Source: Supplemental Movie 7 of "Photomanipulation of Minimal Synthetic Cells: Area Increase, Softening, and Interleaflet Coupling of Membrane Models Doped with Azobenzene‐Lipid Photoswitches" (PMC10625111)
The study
The authors make giant unilamellar vesicles (cell-sized, cell-free lipid bilayer spheres) from the lipid POPC mixed with azo-PC, a photolipid whose azobenzene tail isomerises trans-to-cis under UV and cis-to-trans under blue light, and study how light affects the membrane.

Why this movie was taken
It belongs to the tests of photoswitching over repeated illumination. One vesicle with 10 mol% azo-PC, initial radius about 11 µm, is filmed in a single phase-contrast panel at 16 fps. There is no fluorescent dye; contrast comes from the different sugar solutions inside (sucrose) and outside (glucose). An AC field (5 kV/m, 1 MHz) is used to pull out membrane area stored in thermal fluctuations. UV (365 nm) and blue (470/40 nm) light are applied in turn. Printed labels show time in seconds and when the field, UV or blue light is on. Changing the light filter by hand briefly pauses recording. No scale bar is visible in the frames checked.

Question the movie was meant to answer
How does the shape of the vesicle behave under the field and alternating UV and blue light, over several rounds of illumination?

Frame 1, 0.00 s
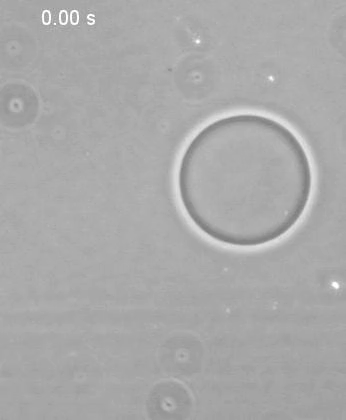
The system is a single giant vesicle: one closed bilayer of POPC with about one azo-PC in ten lipids, enclosing sucrose in a glucose bath. With no proteins or cytoskeleton, its shape is set by membrane area, enclosed volume, bending elasticity and tension. Water crosses the bilayer but sugars hardly do, so osmotic balance should hold the volume nearly constant over seconds, and any added area must go into undulations or a less spherical shape.

Azo-PC supplies that area change. In other work, its straight trans tail packs closely with its neighbours, whereas UV bends it into the bulkier cis form and expands the membrane; blue light reverses most of this. The AC field exerts electrical stress on the membrane, smoothing out thermal ripples and turning hidden area into measurable elongation. The experiment asks whether area and shape respond repeatably over several rounds.

For now the vesicle is at rest, with no field, UV or blue label shown. Its outline is close to circular and smooth, with an unbroken phase-contrast rim, so the sugar gradient and membrane appear intact and little excess area is visible. Some may still be stored in ripples too small or fast to resolve. Azo-PC is probably mostly trans, though phase contrast cannot show this.

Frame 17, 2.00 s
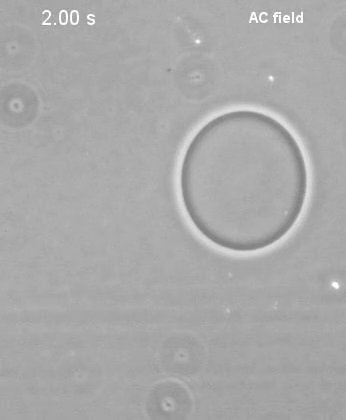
The membrane is giving up area it had hidden in thermal ripples. The vesicle stays round through 1.50 s, then by 2.00 s, with the AC field on, it has become a smooth prolate ellipsoid, about 12% longer than wide. At 1 MHz, electrical (Maxwell) stress from the mismatch in electrical properties between inside and outside probably pulls the poles outward, so the long axis presumably marks the field direction, though no electrodes are visible.

One axis lengthens while the other shortens, as expected if the enclosed volume stays nearly constant. Such a mild ellipsoid needs only about 0.2% more area than a sphere of equal volume, an amount that flattened undulations can plausibly supply without much stretching of the lipids. Half a second or less also leaves little time for appreciable water loss. No UV or blue label is shown, so photoswitching need not be invoked; this shape is the baseline for judging azo-PC's effect.

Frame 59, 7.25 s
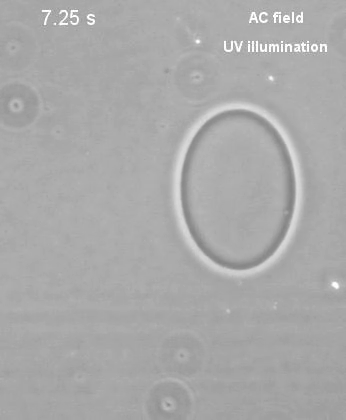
Azo-PC is now enlarging the membrane, and the vesicle puts the new area into elongation. Under the field alone it held nearly the same mild ellipsoid through 7.00 s, about 13% longer than wide, so the ripple area this field could extract was nearly all spent. With UV on at 7.25 s, it is about 40% longer than wide. The poles moved apart while the waist narrowed, with estimated volume steady within about 1%, and the shape now needs about 1.9% more area than a sphere, up from 0.3%.

Since the field stayed on, photoswitching is the likeliest cause: trans tails bend to cis and push neighbouring lipids apart, all within 0.25 s. In the study's companion movie, a POPC vesicle without azo-PC shows no such elongation under the same field and UV, which argues against heating or UV acting on POPC itself. Cis azo-PC also softens bilayers in other work, so easier smoothing of ripples may contribute; shape alone cannot separate the two. The contour remains smooth, without visible buds or tubes, so field-induced tension is probably drawing the added area into the ellipsoid. Whether elongation has finished is not yet clear.

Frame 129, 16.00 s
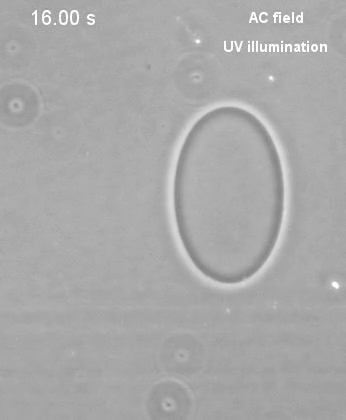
Azo-PC has probably reached a photostationary state, in which UV drives tails to cis as often as they return to trans, so net membrane expansion has stopped. From 1.40 at 7.25 s, the vesicle reached 1.61 times longer than wide by 8.00 s and 1.62 by 8.50 s, approaching the plateau exponentially with a time constant near 0.3 s. Nearly all the expansion is therefore over within about a second of UV, and further UV adds no visible area. By 16.00 s the ratio has slipped to about 1.61, a change too small to interpret alone.

The plateau needs roughly 3.9% more area than a sphere, about 3.6% above the field-only shape. Spread over one lipid in ten, that means each azo-PC gaining about a third of a lipid's area. Vesicles with half azo-PC gain about 18% in other work (PMC11187966), the same amount per azo-PC, so molecular expansion could supply most of it, although smoothing of ripples may add a part. The waist narrowed as the poles advanced, keeping estimated volume constant to about 1%. With the rim contrast also maintained, there is no sign of major leakage. Field stress balanced by membrane tension probably holds this shape.

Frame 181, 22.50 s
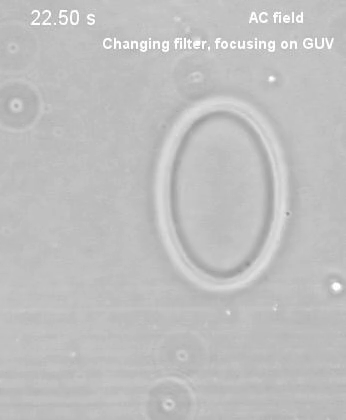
The membrane keeps nearly all its added area after UV is removed, so the elongated shape does not need continued UV, but it has begun to shorten slowly. Under the field alone this vesicle was only about 13% longer than wide. No image was recorded from 16.50 to 19.50 s, yet at 19.75 s, with UV off and the same field, it is still 1.61 times longer than wide, as at 16.00 s. It then shortens steadily to about 1.58 by 22.25 s, while focus is steady until the last frames. Refocusing flips the rim at 22.50 s and makes that single frame unreliable to a few percent.

The azo-PC tails are probably still mostly cis, with a few returning to trans. In other work cis photolipids are fairly stable in the dark, but visible light drives them back, and phase-contrast light can switch them (PMC9221121, PMC9536078), so the imaging light is a plausible cause. The vesicle drifts across the gap by about what its speed predicts, so the wait is probably close to the clock's. Brief UV heating is an unlikely cause of the elongation, since a vesicle this small should cool within milliseconds. Lasting UV damage, such as lipid oxidation, could also leave extra area. Blue light is the test: reversible photoswitching predicts that the vesicle will shorten.

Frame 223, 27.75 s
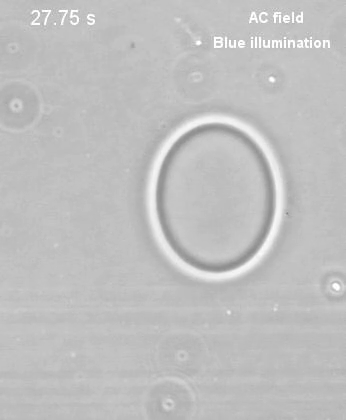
Blue light is now making the membrane contract, as reversible photoswitching predicts. With focus recovered and steady, and UV and blue both off, the vesicle first went on shortening slowly, from about 1.57 times longer than wide at 23.50 s to 1.53 at 27.50 s. That is a loss of under 0.1% of its area per second, and steady focus means it is probably a real, slow return of some tails to trans. By 27.75 s, with blue light on and the field still applied, it is only about 1.25 times longer than wide. The poles drew in while the waist widened, keeping estimated volume nearly constant. Area beyond a sphere falls from roughly 3.0% to 0.85% within a quarter second, far faster than the drift before it.

Azo-PC tails are probably straightening to trans, letting the lipids repack more tightly, so the membrane shortens against the field's pull. This fast reversal argues against lasting oxidation as the main source of the added area. No buds or tubes are visible to suggest that area was shed instead. The vesicle remains longer than its 1.13 baseline: either switching is unfinished or, as in other work, blue light leaves some cis lipid.

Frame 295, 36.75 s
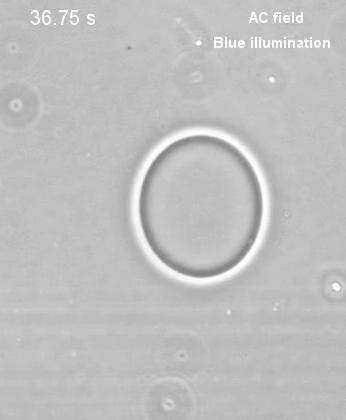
The membrane has finished contracting, and its shape has come back almost to the field-only baseline. The vesicle shortened from 1.25 times longer than wide at 27.75 s to 1.17 at 28.00 s and about 1.155 by 28.25 s, then held that value through 36.75 s. The whole contraction thus took well under a second, about twice as fast as the UV expansion. Probably the bilayer's own resistance to stretching pulls the vesicle in, whereas expansion must wait for the weak field stress to push viscous sugar solution aside; a difference between the switching rates is also possible. Area beyond a sphere is now roughly 0.35%, against 0.3% before UV and 3.9% at the UV plateau, so the extra elongation at 27.75 s was mainly unfinished switching.

Azo-PC has probably settled into a mostly trans blue-light steady state. A related photolipid keeps about a fifth of its tails cis under blue light (PMC9536078); that much here would leave the vesicle clearly longer. Either blue light returned nearly all tails, or the resting membrane already held a similar cis share. The field still holds the mild ellipsoid by flattening ripples. Volume looks unchanged within a few percent and the rim stays continuous, so this first cycle appears reversible without obvious leakage or membrane shedding. Another UV round would test repeatability.

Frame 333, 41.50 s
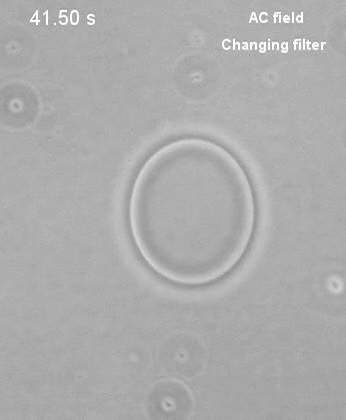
The membrane keeps its compact, blue-switched state after blue light is removed. No image was recorded from 37.00 to 41.25 s. When the vesicle reappears, with the filter change and field still labelled, it is about 1.17 times longer than wide, close to its 1.155 at 36.75 s. The small extra elongation may be a refocusing error, or the first instant of UV before its label appears; one frame cannot tell. Refocusing also reversed the rim contrast, so that reversal is not evidence of sugar leakage.

Under the same labelled field, also during a filter change, this vesicle was between 1.53 and 1.61 times longer than wide after UV. Its shape therefore depends mainly on which light came last, as expected if azo-PC largely stays in whichever isomer mix that light left. Trans is the thermally stable form in other work, so mostly trans tails should not drift back to cis in the dark. The smooth contour shows no buds or tubes. The membrane is probably ready to expand again, and a second UV exposure would test that.

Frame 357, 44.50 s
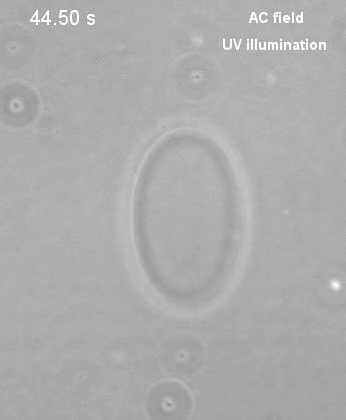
The membrane expands again in its second UV round, so blue light had restored azo-PC's capacity to switch. With the field still applied, the vesicle goes from about 1.17 times longer than wide at 41.50 s to 1.44 at 41.75 s with UV on, 1.54 at 42.00 s and 1.61 by 42.50 s. It holds about 1.62 from 43.00 to 44.00 s, so azo-PC has probably reached its UV photostationary state again. The poles advanced while the waist narrowed, keeping estimated volume within about 1%.

The plateau needs roughly 3.8% more area than a sphere, matching the first round's 3.9% within error. This argues against substantial bleaching of azo-PC, membrane loss, or progressive oxidation, any of which should shift the endpoint. The pace also repeats: the shape again nears its plateau within about a second, so azo-PC has not visibly slowed. By 44.50 s refocusing blurs the rim; the vesicle remains clearly elongated, with no visible buds or tubes.

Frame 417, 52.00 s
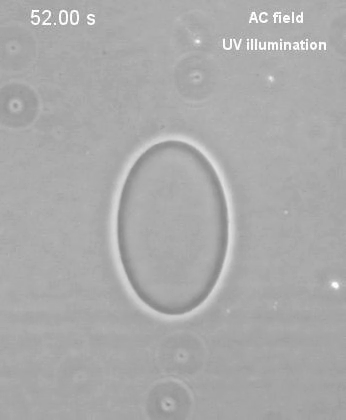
The membrane first stays expanded and then slowly loses area, although UV is still labelled on. With focus recovered, the vesicle is 1.62 to 1.63 times longer than wide from 45.00 to about 47 s, matching the first-round plateau, as expected if azo-PC is at its UV photostationary state. From then it shortens steadily to about 1.57 by 52.00 s, and area beyond a sphere falls from 3.9% to 3.4%.

The decline is smooth and larger than the measurement scatter, and the rim stays equally sharp, so focus does not explain it. Estimated volume shows too little rise for swelling to account for it. Its rate, just under 0.1% of the area per second, is the same as during the UV-off wait before the first blue exposure. A likely reading is that UV no longer reaches the vesicle in full, and imaging light is returning some tails to trans; a slow loss of membrane cannot yet be excluded.

The rim has regained its usual contrast, so the sugar gradient appears intact and the blur at 44.50 s was optical. With no buds or tubes visible, field-induced tension probably still holds the area in one smooth ellipsoid.

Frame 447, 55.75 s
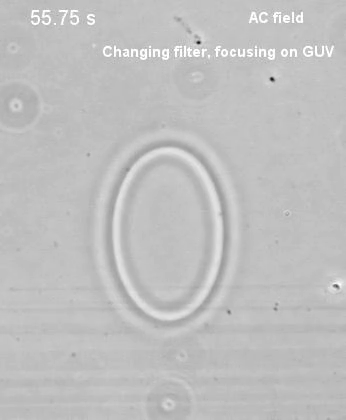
The membrane again keeps most of its UV-expanded area after UV is removed, repeating the memory it showed after the first round. No image was recorded from 52.25 to 55.50 s. With the field still labelled on, the vesicle is about 1.57 times longer than wide at 55.75 s, the same as at 52.00 s. The slow shortening seen before the gap therefore seems to have paused across it. The vesicle's drift over the gap roughly matches its speed, so the wait is probably close to the clock's.

Azo-PC is probably still mostly cis. A pause would fit a slow return to trans that depends on imaging light rather than heat, if that light was blocked while recording stopped; the movie does not show whether it was, and UV acting before the filter moved could also have restored a little area. The reversed rim contrast is optical. The outline is smooth and closed, with no buds or tubes, so the membrane appears to retain its area for a second blue-light test.

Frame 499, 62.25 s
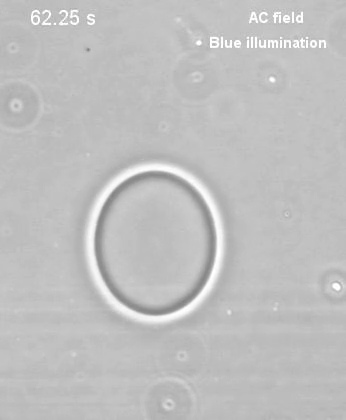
The membrane contracts again under blue light, so azo-PC's cis-to-trans return works in a second round. While UV and blue were off, the vesicle shortened slowly, from 1.57 times longer than wide at 55.75 s to 1.54 at 59.00 s and 1.515 at 61.75 s, the last part in steady, sharp focus. With blue on it is 1.34 at 62.00 s and about 1.18 at 62.25 s under the same field. The poles drew in and the waist widened, with volume constant within about 1%. Area beyond a sphere fell from 2.9% to 0.5% in half a second, close to the first blue endpoint of 0.35%; a little switching may remain.

The slow shortening runs at just under 0.1% of the area per second, as it did before the first blue exposure and late in the second UV exposure. A gradual return of tails to trans, probably driven by imaging light, explains this better than focus, since the rim stayed equally sharp. The rim is continuous, with no visible buds or tubes, so lipid repacking probably removes the area rather than shedding.

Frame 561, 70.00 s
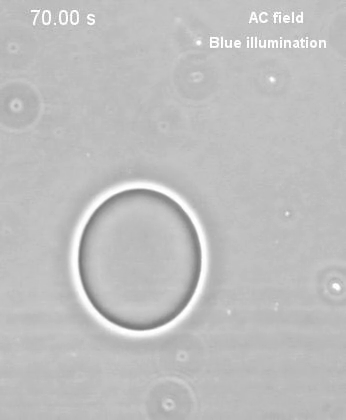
The membrane has completed its second contraction and settled at the same blue-light endpoint as in the first round. With blue light and field both on, the vesicle shortened from about 1.18 times longer than wide to 1.15 by 62.50 s, then held that shape through 70.00 s. The contraction therefore took well under a second, as in the first round, and more blue light removed no further visible area. Azo-PC has probably reached its mostly trans photostationary state again.

Area beyond a sphere is about 0.35%, as at the first endpoint. This helps explain the slow decline between 47 and 61.75 s: a lasting loss of around 1% of the area, or equivalent swelling, would leave too little membrane for any ellipsoid here. The decline was therefore reversible, as expected if tails were slowly returning to trans and blue light only completed the step. Volume stays constant within about 1%, and the smooth, continuous rim shows no buds or tubes.

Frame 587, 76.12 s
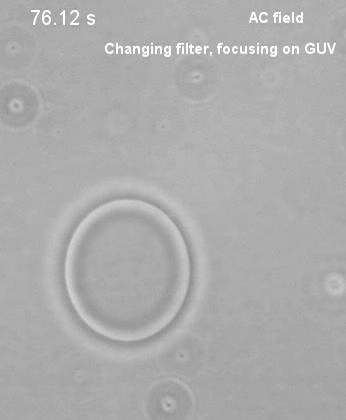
The membrane again keeps its compact, blue-switched area once blue light is off, repeating the dark memory seen at 41.50 s. With the field still labelled on, the vesicle is about 1.14 times longer than wide at 76.12 s, against 1.15 at 70.00 and 73.12 s, so it did not change shape within refocusing error. No image was recorded from 73.38 to 75.88 s; the vesicle's drift since 70.00 s roughly fits the clock, so the wait was probably no longer than it shows.

Azo-PC is probably still mostly trans, its thermally stable form in other work, so neither the dark wait nor the imaging light should push tails toward cis. Over two rounds, the shape under this field has mainly followed whichever light came last. The contour is smooth and closed, without visible buds or tubes, and the reversed rim contrast is the refocusing effect seen before, not evidence of sugar leakage. The membrane is probably ready for a third UV expansion.

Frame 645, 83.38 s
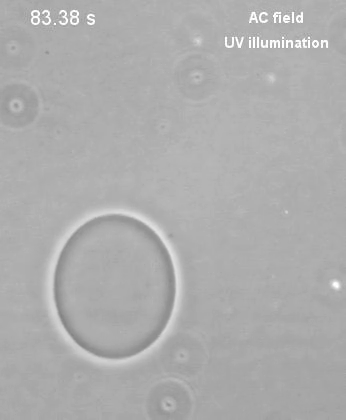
The membrane is beginning its third expansion, and this frame seems to catch azo-PC early in its trans-to-cis switch. With UV now on and the field unchanged, the vesicle is about 1.19 times longer than wide, up from 1.14 at 83.12 s. The poles have moved apart and the waist has narrowed slightly, with volume constant within about 1%. Area beyond a sphere rises from roughly 0.3% to 0.5%, less than a tenth of the way to the earlier plateau of 3.8 to 3.9%. UV has therefore acted for no more than about a quarter second.

Before UV, the vesicle held 1.14 in good focus from about 80 to 83.12 s, so compact-state memory is now clear without refocusing error. That stability contrasts with the steady shortening in good focus during both post-UV waits. The same imaging light and field thus leave the compact membrane alone but shrink the expanded one, as expected if they let cis tails return to trans. The continuous rim has regained its usual contrast, confirming that the reversal was optical rather than leakage.

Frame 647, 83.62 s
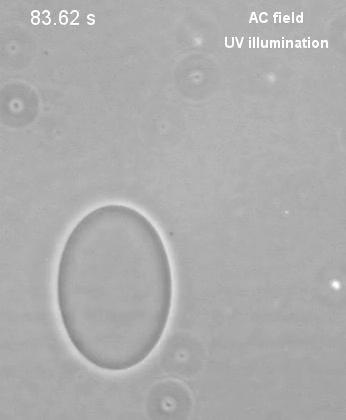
Azo-PC is now switching to cis fast enough to enlarge the membrane by close to 2% in a quarter of a second. With UV on and the field unchanged, the vesicle lengthens from about 1.19 to 1.45 times longer than wide. Both poles advance by similar amounts and the waist narrows, with volume constant within about 1%. Area beyond a sphere rises from roughly 0.5% to 2.3%, more than half of the way from the compact state to the earlier plateau of 3.8 to 3.9%.

At this pace, the small rise seen at 83.38 s needed well under 0.1 s, supporting the guess that UV had only just begun. The pace is also similar to the first round, where the vesicle covered a comparable step between 7.00 and 7.25 s. Switching itself may be faster still, because the field must push viscous sugar solution aside to reshape the vesicle. The contour stays smooth, without visible buds or tubes, so the new area probably goes straight into elongation.

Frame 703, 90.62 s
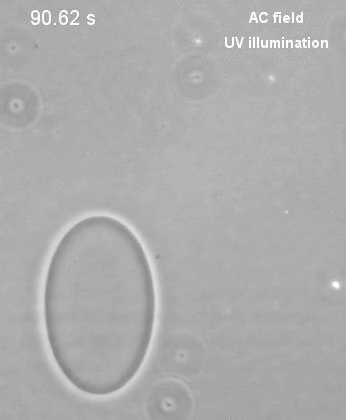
The membrane completes its third expansion and then stops growing, so azo-PC has probably reached its UV photostationary state again. With UV and field on, the vesicle lengthens from 1.45 times longer than wide to 1.61 by 84.38 s and 1.62 by 85.12 s, then holds 1.62 to 1.63 through 90.62 s. Counting from 83.12 s, nearly all the expansion took about 1.3 s at most, much like the first two rounds.

The plateau needs roughly 3.9% more area than a sphere, against 3.9% and 3.8% before, equal within error. Three matching endpoints argue against progressive azo-PC bleaching, lipid oxidation or membrane loss. The slow decline seen from about 47 to 52 s does not appear here over a similar UV exposure, so it is not an inevitable result of long UV. That supports the idea that UV had stopped reaching the vesicle in full during that earlier stretch.

Volume stays constant within about 1%, and the rim keeps its contrast, so neither swelling nor sugar leakage is evident. With no visible buds or tubes, field stress probably holds all resolved area in one smooth ellipsoid.

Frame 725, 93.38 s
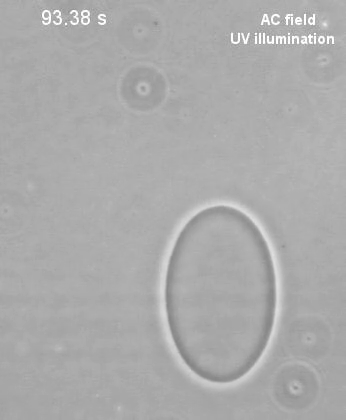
The membrane stays near its third UV plateau and then begins to lose a little area, although UV is still labelled on. The vesicle holds 1.62 to 1.63 times longer than wide until about 92 s, then slips to 1.60 at 93.38 s, with roughly 3.7% more area than a sphere instead of 3.9%. The step is small, but it is smooth and focus is unchanged. It resembles the start of the decline seen late in the second UV exposure, so UV may again have stopped acting in full, letting some tails return to trans. Estimated volume is constant within about 1%, and the rim stays sharp and continuous, without visible buds or tubes.

The vesicle's large displacement between 90.62 and 90.88 s is a repositioning of the sample, since the surrounding particles shift with it. The membrane comes out of it with the same elongation and long-axis direction. That fits a steady balance of field stress and membrane tension setting the shape, with any flow-induced distortion gone by the next view. Afterwards the vesicle drifts only slightly relative to those particles.

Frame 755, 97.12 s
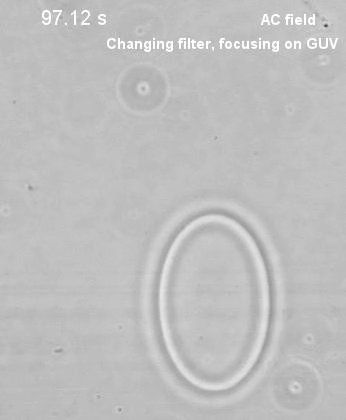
The membrane keeps its expanded area after UV is removed for a third time, so azo-PC is probably still mostly cis. No image was recorded from 93.62 to 96.88 s. With UV off and the field still labelled on, the vesicle is 1.60 times longer than wide at 97.12 s, the same as at 93.38 s. Its drift across the gap matches its speed, so the wait was probably close to the clock's.

The slow shortening that began before the gap thus seems to have paused across it, as after the first two UV exposures. That would fit a return to trans that needs imaging light, if the light was blocked while recording stopped, which the movie does not show. Both earlier waits then continued down to about 1.52 or 1.53 before blue light.

The long axis keeps its direction while the vesicle drifts by about a tenth of its width relative to nearby particles, as expected if the field, not attachment to a surface, sets its shape. The closed outline shows no buds or tubes, and the reversed rim contrast is again optical.

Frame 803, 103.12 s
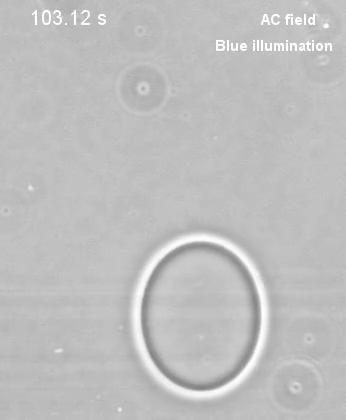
The membrane contracts under blue light for a third time, and this frame probably catches azo-PC partway through its cis-to-trans return. Under the same field, the vesicle is 1.55 times longer than wide at 102.62 s, 1.52 in the first blue-labelled view at 102.88 s, and 1.25 at 103.12 s. Both poles draw in and the waist widens, with volume constant within about 2%. Area beyond a sphere falls from 3.2% to 0.8%, leaving some contraction before the earlier endpoint near 0.35%. The smooth, continuous rim shows no buds or tubes, so tighter lipid packing still explains the loss better than shedding.

Before blue light, the vesicle again shortened slowly, from 1.60 at 97.12 s to 1.55, still falling in good focus after about 100.6 s. This gradual loss has now followed all three UV rounds at similar rates, which makes a real return of some tails to trans the likely cause. Imaging light is a plausible driver: in other work cis photolipids are stable in filtered light or darkness (PMC9221121), while green light returns them to trans over tens of seconds (PMC9536078).

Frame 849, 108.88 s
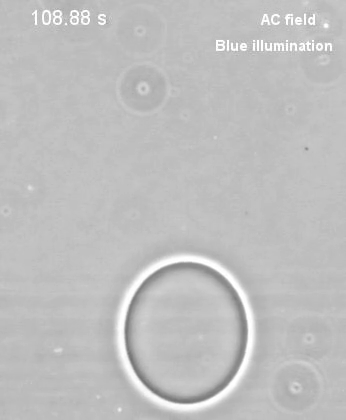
The membrane finishes its third contraction and settles at the same compact endpoint, so azo-PC has probably reached its mostly trans blue-light steady state again. Under the unchanged field, the vesicle shortens from 1.25 times longer than wide to 1.17 at 103.38 s and 1.15 by 103.88 s, then holds that shape through 108.88 s. Counting from the last view before the blue label at 102.62 s, contraction took no more than about a second, again faster than the UV expansions.

Area beyond a sphere is again roughly 0.35%, with volume constant within about 1%. Near a sphere, elongation is very sensitive to area, so even a few tenths of a percent lost over three cycles should have rounded the vesicle visibly. The matching endpoints therefore argue against cumulative shedding, substantial swelling or photodamage. They also show that the slow losses after each UV round were reversible.

The vesicle drifts by nearly a fifth of its width relative to nearby particles without reshaping, so it appears free rather than anchored. The rim stays continuous, without visible buds or tubes.

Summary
This cell-free vesicle turns a molecular change into a shape change. At nearly constant volume, any membrane area beyond a sphere's can appear as elongation, which the AC field draws out along one axis. The vesicle was round at rest (0.00 s). The field alone made it about 1.13 times longer than wide (2.25 to 7.00 s), probably by smoothing thermal ripples.

UV stretched it to about 1.62 (7.25 to 8.50 s), as expected if azo-PC tails bend to cis and push lipids apart. Blue light returned it to about 1.15 (27.75 to 28.25 s), as tails presumably straightened. The second round repeated this (UV from 41.75 s, blue from 62.00 s), as did the third (UV from 83.38 s, blue from 102.88 s). Between exposures the compact shape held, but the expanded shape slowly shortened. Estimated volume was steady within a few percent, the rim stayed continuous, and no buds or tubes were visible.

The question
Under the field, the vesicle lengthens reversibly in UV and shortens in blue light, over three full rounds. UV plateaus were all about 1.62 (8.50 to 15, 43 to 47 and 85 to 92 s), needing roughly 3.8 to 3.9% more area than a sphere. Blue endpoints were all about 1.15 (36.75, 70.00 and 108.88 s), near the field-only 1.13. Nearly all of each expansion took about a second, and each contraction about half that.

The movie answers the shape question clearly for this vesicle. It shows the mechanism only indirectly: isomers are not seen, and light was never applied without the field. The azo-PC-free control is in a companion movie, where a POPC vesicle under the same field and UV stays at 1.04 to 1.05, so azo-PC is needed.

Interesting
1. The expanded vesicle shrinks slowly without blue light, by roughly 0.1% of its area per second in all three post-UV waits (to 1.53, 1.515 and 1.55). The same loss starts before the UV label ends, clearly from about 47 s and weakly from about 15 and 92 s, so UV may have stopped acting before its label did. It seems to pause while recording stops. Confidence that the loss is real is high, because it occurs in steady focus; imaging light returning tails to trans is a moderate guess. In other work, cis photolipids are stable when imaging light is filtered to 546 nm (PMC9221121), but phase-contrast light can switch them (PMC9536078). Vary imaging wavelength and intensity, with a true dark control and logged shutters.

2. UV adds about 3.6% visible area with only 10 mol% azo-PC. Per azo-PC this equals the 18% gain reported at 50 mol% (PMC11187966), which favours molecular expansion. Yet another 10 mol% vesicle in a companion movie gains only about 2%, so hidden ripple area or actual composition may differ between vesicles. Measure area by micropipette aspiration at several tensions, and repeat over many vesicles and azo-PC contents.

3. Area grew by close to 2% in a quarter second (83.38 to 83.62 s) without visible buds or tubes. In a companion movie without the field, a 50 mol% vesicle sprouts outward buds under UV, so field tension may suppress budding here; the richer composition could also matter. Small structures could escape phase contrast. Repeat at 10 mol% without the field, with a membrane dye, and with azo-PC in one leaflet.

